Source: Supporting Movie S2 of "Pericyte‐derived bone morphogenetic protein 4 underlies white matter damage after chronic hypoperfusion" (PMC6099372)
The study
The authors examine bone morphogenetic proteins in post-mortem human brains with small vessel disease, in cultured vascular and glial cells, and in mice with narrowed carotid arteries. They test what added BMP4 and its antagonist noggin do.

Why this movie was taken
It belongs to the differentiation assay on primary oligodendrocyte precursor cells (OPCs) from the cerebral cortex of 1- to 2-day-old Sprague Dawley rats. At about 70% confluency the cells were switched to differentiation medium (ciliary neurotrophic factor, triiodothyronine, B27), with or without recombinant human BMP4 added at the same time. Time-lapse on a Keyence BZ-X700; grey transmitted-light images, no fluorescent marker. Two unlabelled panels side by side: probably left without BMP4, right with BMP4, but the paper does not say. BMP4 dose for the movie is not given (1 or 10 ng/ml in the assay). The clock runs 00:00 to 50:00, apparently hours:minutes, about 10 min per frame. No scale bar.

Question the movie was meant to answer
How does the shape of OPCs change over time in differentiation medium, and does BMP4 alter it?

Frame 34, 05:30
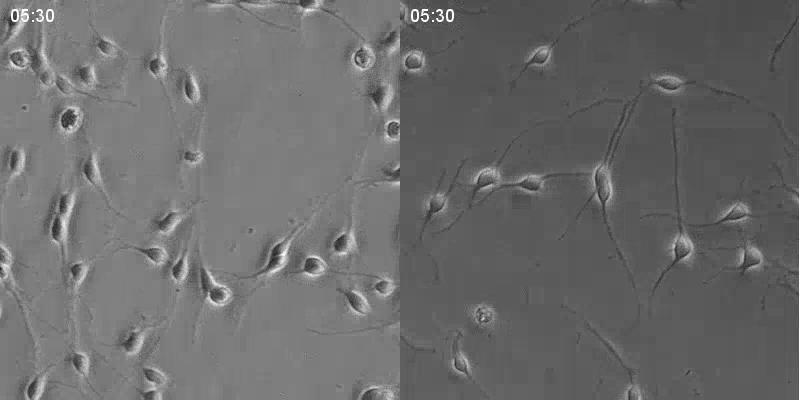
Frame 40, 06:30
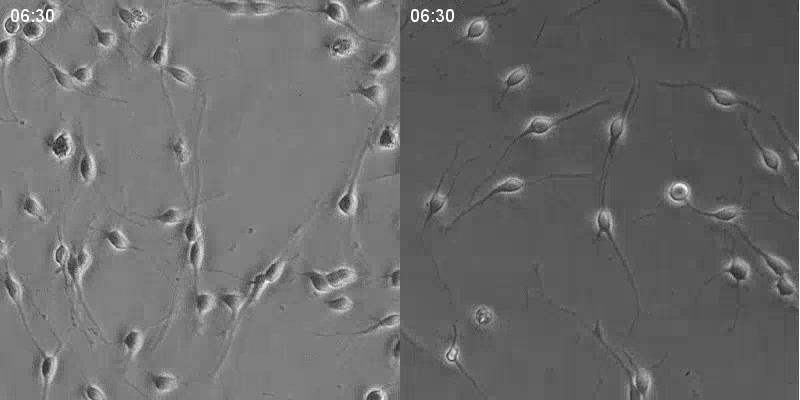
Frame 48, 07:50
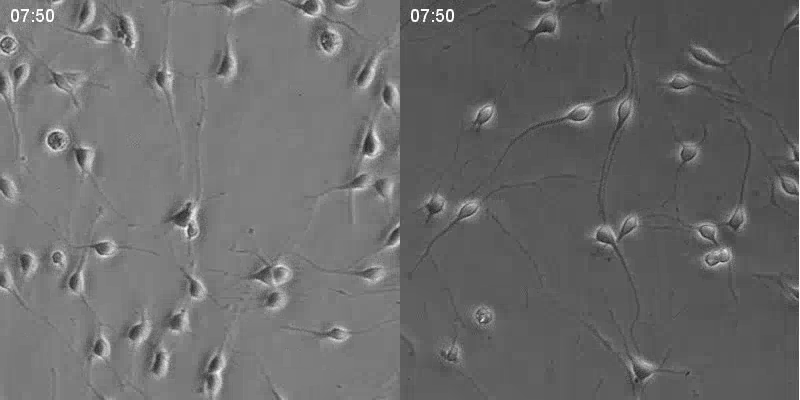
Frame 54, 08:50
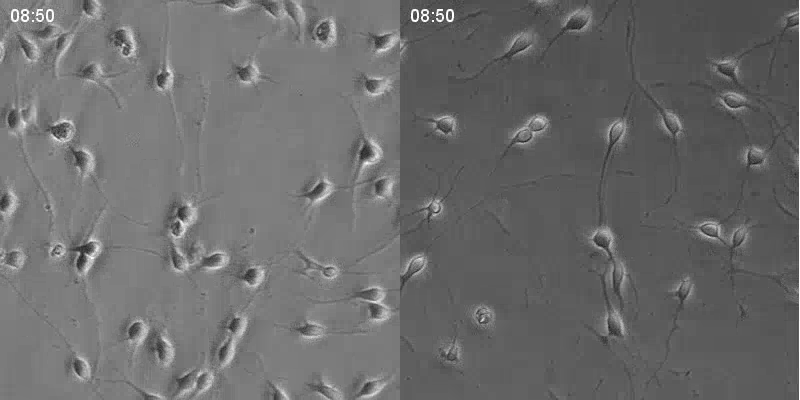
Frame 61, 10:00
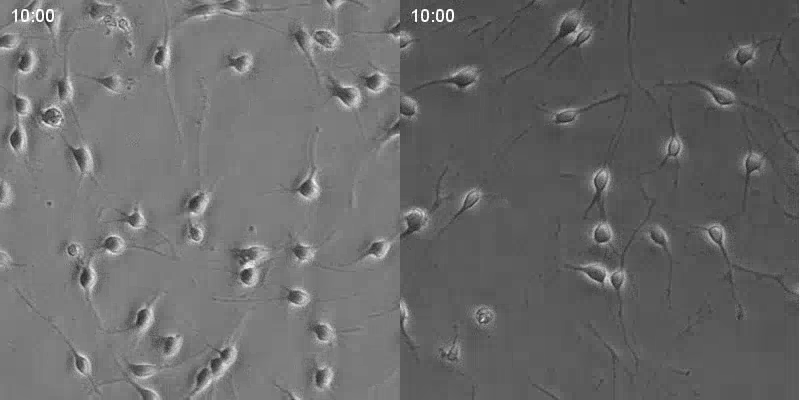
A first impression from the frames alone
Presumed BMP4 cells may complete one division and then skip the next round, while the control goes on to a second. Seen: divisions occur in both fields through about 14 h. The presumed BMP4 field has its last visible division complete by 17:00 after roughly doubling, and the control shows a burst of at least eight divisions from 23:10 to 27:00. One control cell born at 28:20 appears to be the cell that divides again at about 47:10, an interval near 19 h. Inference: the control burst follows the earliest control divisions (about 03:00-06:30) by a similar interval, so it may be a partly synchronised second round. The other field would then be missing the round expected after its 06:30-14:10 divisions. That fits a signal acting in the daughters' G1 rather than on cycles already running. Lower starting density could do the same by reducing mitogenic contact.

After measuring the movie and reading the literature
Presumed BMP4 cells stop dividing; controls keep going
In the one right-hand field, probably given BMP4, 12 of 12 clear divisions came in the first 17 hours and none in the next 33, against 16 late divisions in the other field; a timed second round that these cells skip was not shown, and the cause is untested.

First, what cannot be tested: each condition is one unlabelled field at different density, with no noggin, cycle marker or replicate. Full lineages could not be built. The test for a synchronised second round came out against it.

What is seen is a strong contrast between two fields. In the right field, presumed BMP4, 12 clear divisions occur from 06:50 to 16:50 and none in the next 33 h. The filter that scores all 12 finds ten late sites; none of ten is seen to split, and six contract or break up as dying cells do, from about 37:30. The left field has 13 divisions by 16:40 and 16 from 21:30 to 47:10. With rough cell counts p is below 0.001, within these two fields only.

The lineage reading is weaker. The 19 h control cell is real, and its sister divides about an hour earlier. Four of five control intervals are 17.5-19 h. The fifth is 12.3 h: a cell born at 11:00 divides at 23:20 in the proposed second-round burst, so it does not descend from the 03:00-06:30 divisions. Three other burst cells had gone at least 11 to 15.5 h undivided. Control division times are not detectably clustered (p=0.41). Of 18 control daughters born from 21:30 to 28:20, three are traced to another division, so most control cells may stop too. In the right field no founder was seen dividing twice, but several tracks failed and only two daughters were reliably followed.

The best explanation is ordinary: started cycles finish, then cells turning astrocyte-like leave the cycle (about 0.55). That BMP4 causes this, or acts in G1, is untested. Density and conditioned medium remain possible; ill health may contribute late.

The sister movie in mitogen-rich medium speaks partly against a fixed rule: its presumed BMP4 panel has five divisions after 17:00 and stops only after about 31 h, while the control continues.

The paper already argues that BMP4 acts at the expense of OPC proliferation, from marker and tissue data, while noting studies with no or positive effects. I found no division counts in its text, Figure 5 or supplement legends. Figure S3A, with the labelled stills, could not be displayed. Among other papers opened, PMC6529590 is nearest: BMP4 turns cultured OPCs astroglial, with no division timing in the passages read. What is left as new is timing in one field. Density-matched replicates with EdU or FUCCI and noggin would decide it.

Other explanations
1) Density or conditioned medium: about 0.25. For: the control has about 1.5 times more cells and PDGF/FGF are withdrawn. Against: sparse right-field cells divided before 17 h. Not excluded.
2) Literal form, exactly one division per BMP4 founder and a missed synchronous round: about 0.07. For: 0 founders seen dividing twice; four of five control intervals 17.5-19 h. Against: the fifth is 12.3 h; clustering p=0.41; the one burst cell with a resolved birth was born at 11:00, not 03:00-06:30; of 18 daughters from the nine divisions at 21:30-28:20, only 3 are traced to a further division (three later dividers have untraced births); five BMP4-panel divisions after 17:00 in S1.
3) Chance between fields or local ill health: about 0.1. For: one field each, late deaths. Against: p below 0.001 within the fields; deaths start long after divisions stop.
4) Swapped panels: about 0.03. The left ends round with membrane-like sheets, the right multipolar, as the paper describes for control and BMP4.
5) Missed late mitoses: low; the filter scores all 12 known ones and 0 of 10 late candidates is seen to split, but extreme margins were not searched and one candidate is cut off by the movie end.

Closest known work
Nearest opened: PMC6099372 (source): same cells, medium and movie; claims reduced OPC proliferation from marker and tissue data, no divisions counted. PMC6529590 (passages): BMP4 makes cultured OPCs astroglial through BMPRIA; no division timing in the passages. PMC4884839 (review passages): BMP4 suppresses the oligodendrocyte lineage, but BMP4 infusion in demyelinated mice raised proliferating OPCs, the opposite direction. PMC3441353 (review passages): OPCs divide for a limited period, then exit and differentiate. PMC5430791 (abstract opening only): thyroid hormone under hypoxia makes OPCs quiescent. PMC13751466 (abstract opening only): BMP/Wnt and astrocyte-like OPCs. Left as new: only the timing, divisions ending by 17 h in one presumed BMP4 field while control divisions continue to 47 h. Search limited to openly licensed papers.

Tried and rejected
Ring-filter hits alone: mostly debris and interphase cells, so strips were inspected by eye. Synchronised control burst: not separable from random timing. The cell dividing at 23:10 as a daughter of the 11:00 division: it is a neighbour; the cell dividing at 23:20 is the daughter. Late right-field rounding as mitosis: six of ten sites contract and condense instead. Second-generation BMP4-panel divisions in S1: tracks ended at edges or jumped cells. Daughters of the earliest control divisions: too fast and crowded to follow.

